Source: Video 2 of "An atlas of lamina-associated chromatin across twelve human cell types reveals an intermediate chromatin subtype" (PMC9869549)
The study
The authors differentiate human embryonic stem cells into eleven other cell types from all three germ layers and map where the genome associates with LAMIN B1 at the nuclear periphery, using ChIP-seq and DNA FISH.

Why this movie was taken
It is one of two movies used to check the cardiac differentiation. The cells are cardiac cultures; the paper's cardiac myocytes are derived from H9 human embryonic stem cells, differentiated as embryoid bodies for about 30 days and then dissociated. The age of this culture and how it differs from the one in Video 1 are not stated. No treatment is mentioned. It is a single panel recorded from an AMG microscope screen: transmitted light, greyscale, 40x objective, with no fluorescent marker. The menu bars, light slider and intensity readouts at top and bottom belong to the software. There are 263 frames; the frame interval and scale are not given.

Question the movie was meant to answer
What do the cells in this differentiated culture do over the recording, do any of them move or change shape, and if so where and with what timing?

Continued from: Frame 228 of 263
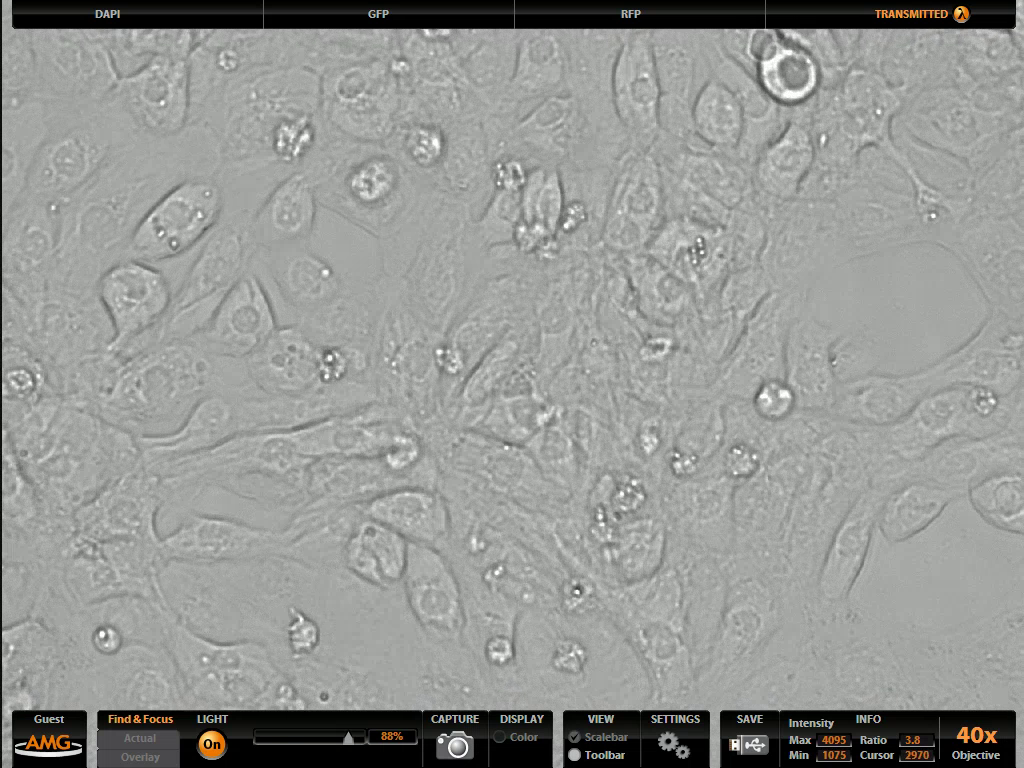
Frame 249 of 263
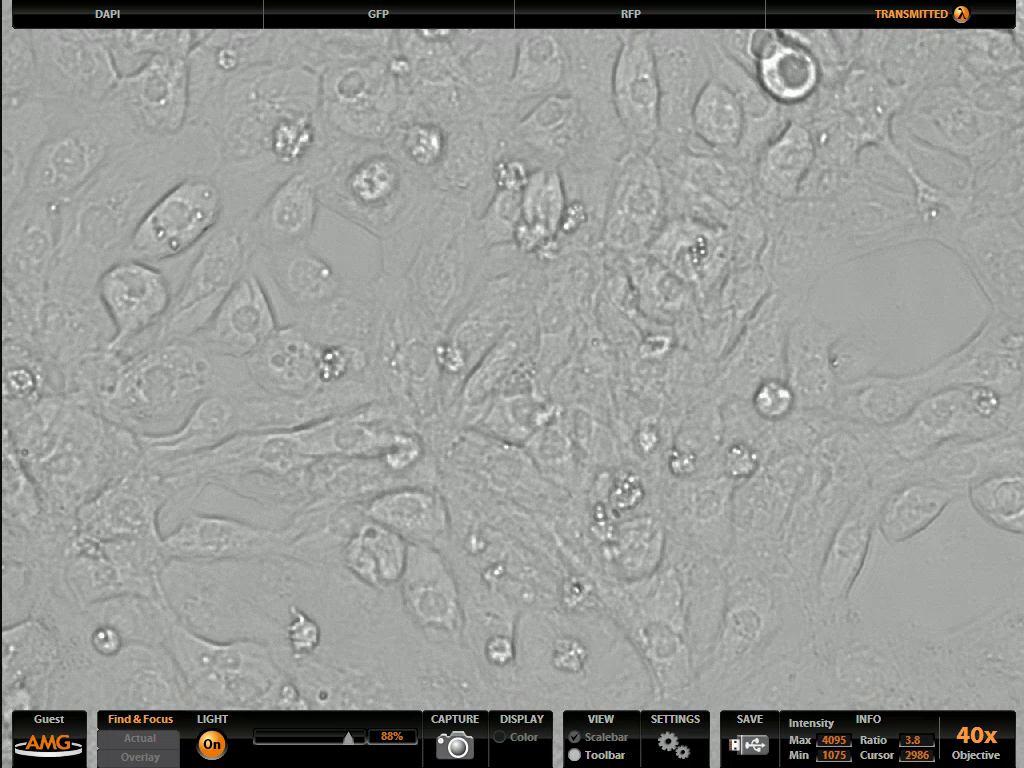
The beating cells have finished releasing the contraction that began at frame 225, rested, and are just starting another. The partly released strain at frame 228 is mostly gone by frame 231, and the crowded centre is nearly still to frame 248 while bodies beyond the large gap creep back a little further. As the cells relax, the pale nucleated cell next to the polygonal bare area recovers its outline, that area's straight margins sharpen, and the large gap's far margin moves outward again. The return on both sides of the centre suggests elastic recoil, with adhesions and stretched neighbours restoring length once calcium is probably cleared and cross-bridges detach.

At frame 249 the refractile body shifts away from the large gap again, cells in the centre and below it move slightly, and the gap cells begin to converge, all by less than half of a full beat. A new contraction has therefore probably begun, about 24 frames after the last. If a myocyte sets the pace, its membrane has just reached threshold and calcium is starting to rise. Neither crawling nor detachment accompanies the cycle.

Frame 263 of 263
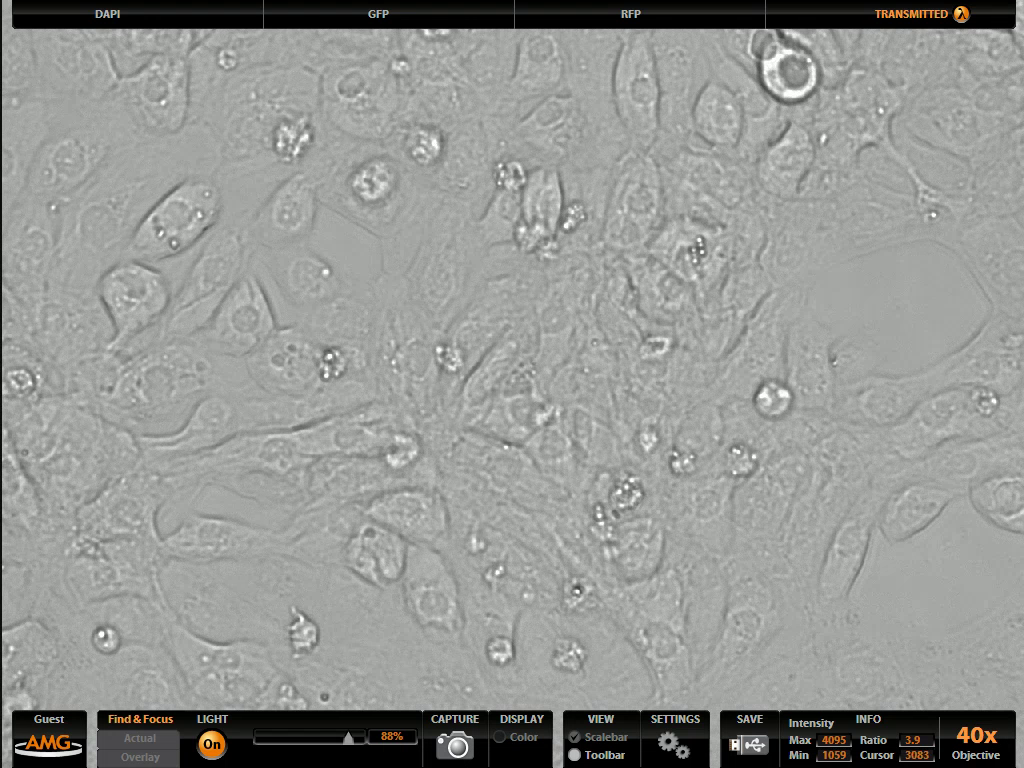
The cells completed one more contraction, on schedule, and recovered to rest before the recording ended. The small shifts at frame 249 grow to full strain by frames 250 to 251: the pale nucleated cell beside the polygonal bare area narrows and its outline fades, that area's straight margins soften, and cells along the large gap's margin draw together. The strain holds to frame 252, the refractile body swings past its resting place at frame 253, and most of the layer is released by about frame 255, after which it is nearly still to frame 263. Firmer edges below the refractile body persist at rest, so they do not mark contraction by themselves.

This onset comes about 24 frames after the last, and the nine cycles since frame 41 average about 23 frames. That regularity, with quick onset, a slow final return and nearly complete recovery, strongly suggests spontaneously paced cardiomyocytes pulling on attached neighbours. Without markers or calcium signals, the pacemaking cells and electrical coupling stay unidentified, and the beat rate cannot be converted to time.

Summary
This cardiac culture behaves as a connected sheet driven by spontaneous, repeated contraction, probably from immature cardiomyocytes. In such cells, a pacemaker potential triggers calcium entry and release, sarcomeres shorten, and calcium removal permits relaxation; none of this was measured here.

Eleven contractions start near frames 19, 41, 61, 86, 109, 136, 158, 178, 202, 225 and 249, and frame 1 catches another near its peak. Intervals are 20–27 frames, averaging 23, with no steady slowing. All the beats are of similar size. Strain builds within one to four frames, lasts about 6–9 frames in all, then gives way to a longer rest during which bodies beyond the large gap still creep back. The screen image refreshes unevenly, so frame counts within a beat are poor measures of its speed, and apparent holds may be stalled images.

Apart from a slow, uniform drift much smaller than a cell, features return to the same relative positions at frames 123, 187 and 263, so the strain is largely elastic and attachments hold.

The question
Yes, cells move and change shape rhythmically. Those in the crowded centre, around and below the refractile body, and bordering the bare areas shift by a small fraction of a cell width, then recover. The band of cells along the large gap shortens by about 2.5–2.8% in every beat. The pale nucleated cell beside the polygonal area also narrows, while the flat cells across that area are stretched by about 3–4%. The shortening regions are the best candidates for active muscle and the stretched one is probably passive, but displacement alone cannot prove either. I saw no crawling, division or detachment.

The movie answers clearly that the culture contracts repeatedly, and when in frames. It only partly answers where force is made. The rate in real time cannot be obtained. The companion culture in Video 1 also beats, about every 11 frames; if both recordings run at similar rates, it beats about twice as often.

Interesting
First, the sheet does not move in step. The refractile body moves away from the large gap at onset, then usually swings past its resting position the other way before settling. The flank opposite the gap releases before the gap cells in the beats followed. Myocyte groups may contract and relax in sequence, or the sheet may recoil unevenly. In other stem-cell-derived sheets, spontaneous contraction began at several sites and relaxation started centrally (PMC7511828). The order is fairly certain; its cause is not. Fast calcium or voltage imaging with displacement mapping would separate these.

Second, much of the variation in interval is probably uneven recording. The microscope's intensity readouts update about every 19 frames; counted against them, variation between beats falls from about 9% to about 4%. If those updates are regular in time, the pacemaker is steadier than frame counts suggest. Human stem-cell-derived myocytes do show beat-rate variability, and high ivabradine doses can raise it, perhaps through off-target effects (PMC6773847). Timestamped recording would settle how much is real.

Third, a straight margin of the polygonal bare area sharpens at rest and softens during beats. Because the flat cells beyond it are stretched at that moment, thinning is a better guess than slackening; focus could contribute, so confidence is low. Traction-force microscopy, laser cutting and cardiac troponin T staining would test tension and identify the myocytes.

